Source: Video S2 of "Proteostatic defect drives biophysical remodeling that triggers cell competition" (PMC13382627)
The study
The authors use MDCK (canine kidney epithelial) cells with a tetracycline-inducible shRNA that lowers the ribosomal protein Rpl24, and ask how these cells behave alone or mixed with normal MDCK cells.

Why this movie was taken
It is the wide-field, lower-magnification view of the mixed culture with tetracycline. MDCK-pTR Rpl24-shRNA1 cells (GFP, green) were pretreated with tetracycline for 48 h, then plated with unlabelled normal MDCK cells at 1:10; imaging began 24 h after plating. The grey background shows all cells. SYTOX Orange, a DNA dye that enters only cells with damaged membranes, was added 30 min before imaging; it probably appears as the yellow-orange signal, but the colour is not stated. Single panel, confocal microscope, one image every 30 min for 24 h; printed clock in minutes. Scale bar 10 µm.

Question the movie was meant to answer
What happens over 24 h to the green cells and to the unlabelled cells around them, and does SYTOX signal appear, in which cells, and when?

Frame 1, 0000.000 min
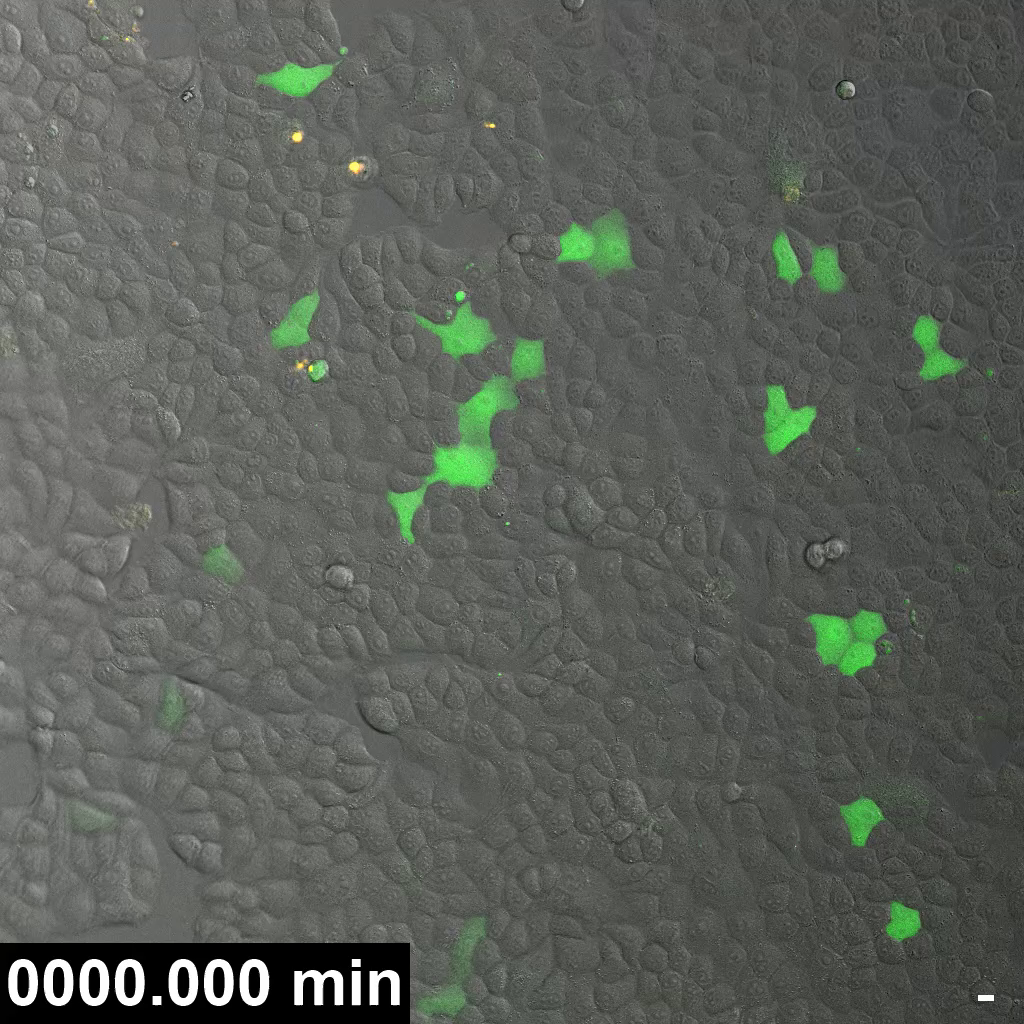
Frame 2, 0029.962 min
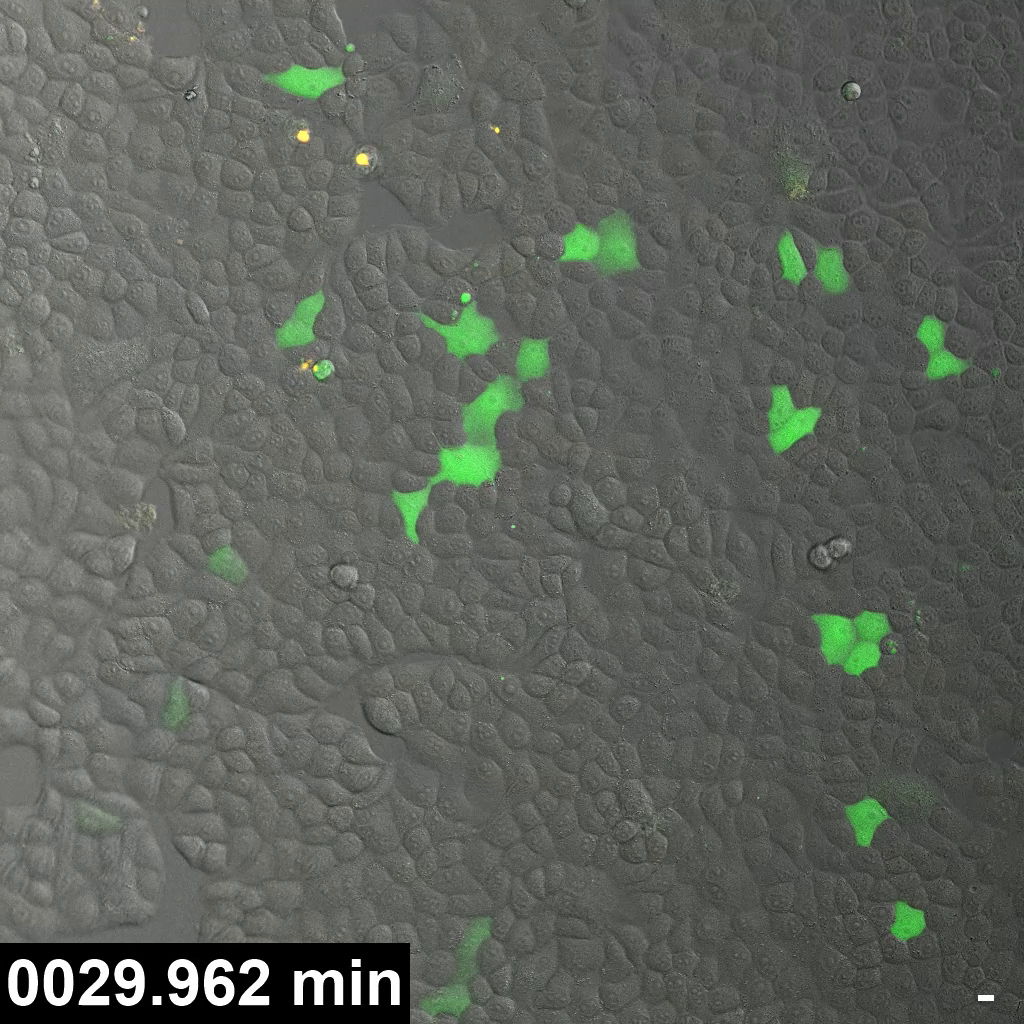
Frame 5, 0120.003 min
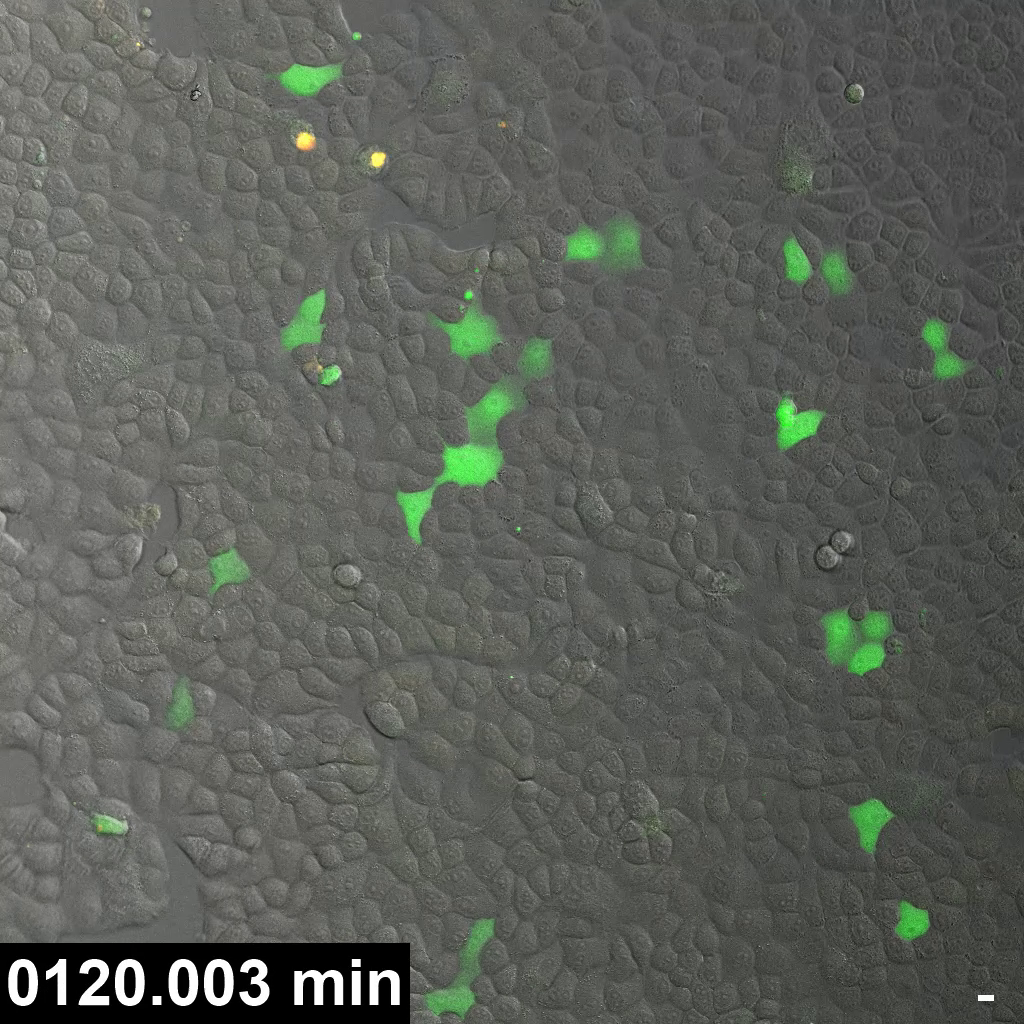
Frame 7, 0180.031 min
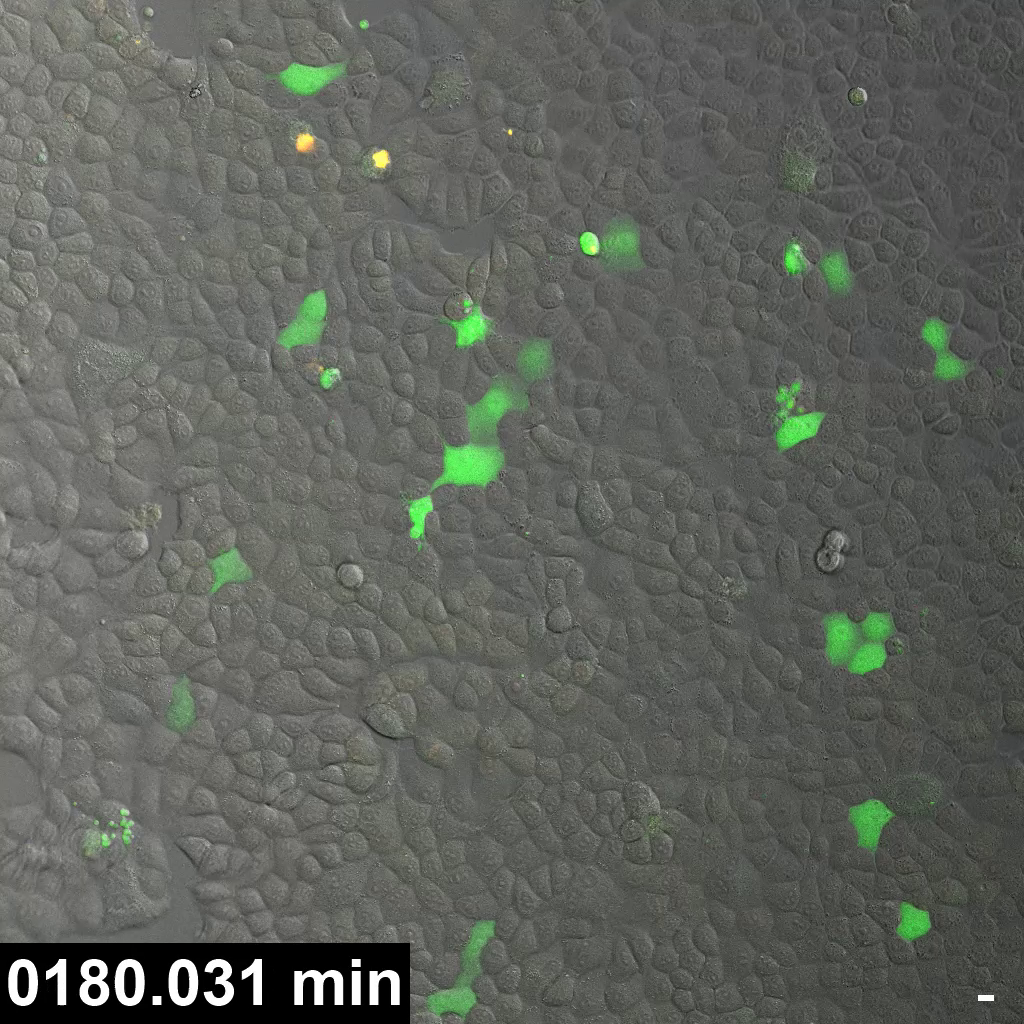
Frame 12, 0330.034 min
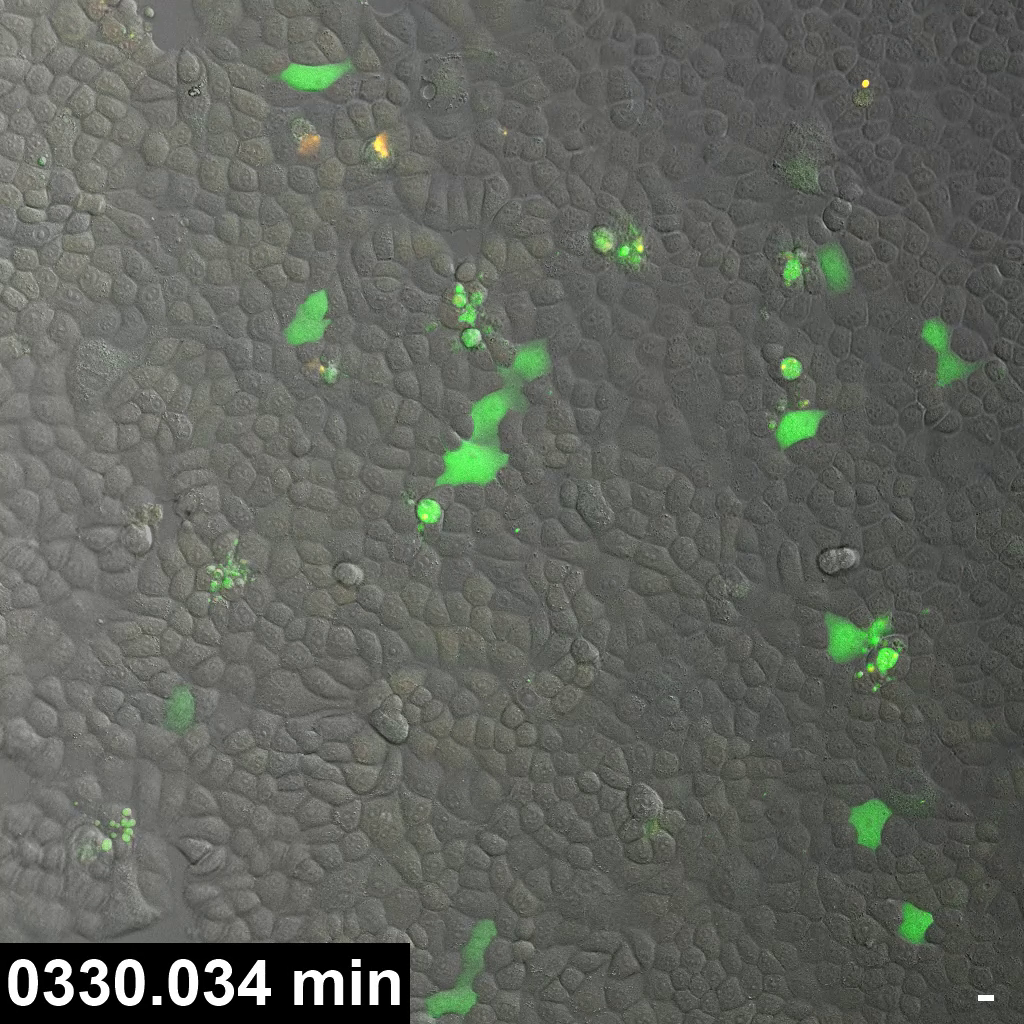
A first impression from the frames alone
Losses inside GFP groups usually stop before the last member, often with one survivor left beside its dead partner. In the frames, the V-pair loses one of two cells, the pair near the right side loses one of two, and the three-cell cluster loses two of three. The starting chain loses its star-shaped and tapered end cells, while the interior cells live on. Only the upper pair loses both members. Each survivor then stays spread beside the corpse for 15 h or more. This could be uneven knockdown. In other epithelia, however, a dying cell triggers ERK pulses that protect its neighbours for hours, and that could also leave survivors. A third possibility is that end cells die because they touch more normal cells. The two deaths in the upper pair, about 90 min apart, argue against complete protection. The groups are few, so the pattern may be chance.

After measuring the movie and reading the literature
Survivors beside dead partners fit chance
Some knockdown cells do outlive a dying green neighbour, but in this one movie (8 groups, 12 deaths among 26 green cells) that happens no more often than random sharing-out of the deaths would give, although the sample is too small to exclude partial protection.

First, what cannot be tested: there is one informative field, no ERK reporter and no Rpl24 level per cell. The other two movies cannot repeat the finding: one shows a lone cell, the other, without tetracycline, almost no green death.

What is seen is partly as described. The V-pair and right pair each lose one cell, the triplet two of three, the upper pair both, and the star-shaped and tapered cells die. Survivors stay spread 18-22 h. But the right pair is separated by an unlabelled cell, the star does not touch the chain, and the chain's true upper end lives. Two groups that lost nobody, and probably a third, were left out.

Are survivors commoner than chance? Of 26 green cells, 12 die. Shuffling the death times gives 4.8 partial-loss groups of 8; 4 were seen. It gives 3.6 groups with one survivor; 3 were seen. When nearly half the cells die, a leftover partner is the usual outcome. This test is weak: even complete protection would stand out in only 27% of simulations. The stronger evidence is timing. In 2 of 6 contacting pairs with a death, both members died within two hours, which complete protection would give in 1% of simulations. Partial protection is not excluded. Those deaths fall inside the 3-4 h protection reported around dying MCF10A cells.

Survival beside a corpse mostly follows from timing: 10 of 12 deaths came in the first 5.5 h. One measurement leans against pure chance. Afterwards none of 11 cells touching another green cell died, against 2 of 5 that did not (p 0.083). That could mean group contact helps late on, as the paper's rarely dying colony-centre cells suggest (Fig S1J). Yet among contacting cells the dead had less contact with normal cells, the opposite of the proposed edge effect (rough outlines). GFP level and area did not predict fate.

The mechanism is untested. Uneven stress is plausible, since only about 35% of knockdown cells carry aggregates (Fig 4B). Why deaths come early here is unknown; the paper shows deaths at 3, 13 and 18 h.

The paper already reports about 30% death in 24 h, so survivors are expected. Nothing in this movie sets partner survival apart from chance, and the proposed neighbour protection is not supported.

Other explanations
1. A dying cell protects its partner through ERK/EGFR or FGF (about 8%). For: known elsewhere, lasting 3-4 h; 0 of 3 survivors with a dead contact partner died later, but neither did the other 8 contacting survivors. Against: 2 of 6 pairs lost both members within 2 h, which complete protection gives in 1% of simulations; survival lasts 18-22 h; no ERK readout.
2. Group contact lowers risk, or contact with normal cells raises it (about 17%). For: Fig S1J, colony-centre cells rarely die; contacting cells died 6/17 against 6/9 (p 0.22), late 0/11 against 2/5 (p 0.083). Against: the upper chain end lives; among contacting cells the dead had less normal-cell contact (median 0.70 vs 0.82, p 0.003, n=5 vs 11, rough outlines); all cells p 0.76.
3. Uneven knockdown or stress (not exclusive; it could be the source of the chance pattern). For: aggregates in only about 35%. Not tested; GFP level (p 0.89) and area (p 0.37) do not predict fate, but GFP is not Rpl24.
4. Imaging artefact: unlikely for the deaths (small drift, no repeated frames); an effect of starting imaging on the early timing is not excluded.

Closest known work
Nearest: PMC13382627 (opened, source): same cells, partial death, need for contact with normal cells; it does not analyse small groups. What is left as new is only a per-group count that fits chance.
PMC8137148 (opened in part): MDCK competition with death set by density or by fraction of perimeter touching winners; Scribble losers, no partner-survival analysis in the parts read.
PMC11308913 (opened in part): restates Gagliardi 2021, apoptosis-triggered ERK/Akt waves protecting neighbours for 3-4 h in MCF10A; not competition.
PMC8590049 (opened in part): FGF2 from apoptotically stressed cells protects neighbours through MEK-ERK; not competition.
PMC4848481 (opened in part): Scribble-knockdown MDCK cells die by compaction through p53, whose level varies with compaction.
Gagliardi 2021 and Valon 2021 originals were not opened.

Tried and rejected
First automatic outlines split touching cells badly (V-pair survivor 234 px) and its contact numbers are not used; a check uses a seeded partition. GFP, area and contact fraction gave no effect over 25 measured cells (one dim cell left out). The contrary contact result (p 0.003) is reported but not promoted: a subset, rough borders, several tests. My first draft called the early wave field-wide in single cells too; a check does not support that (true singles 2 early, 2 late), so it is withdrawn. Scoring was by eye and unblinded, to about one frame; very dim or punctate cells and existing corpses were excluded. Tests the claim needs and that cannot be run here: more fields, an ERK reporter with EGFR/MEK block, and Rpl24 level per cell.

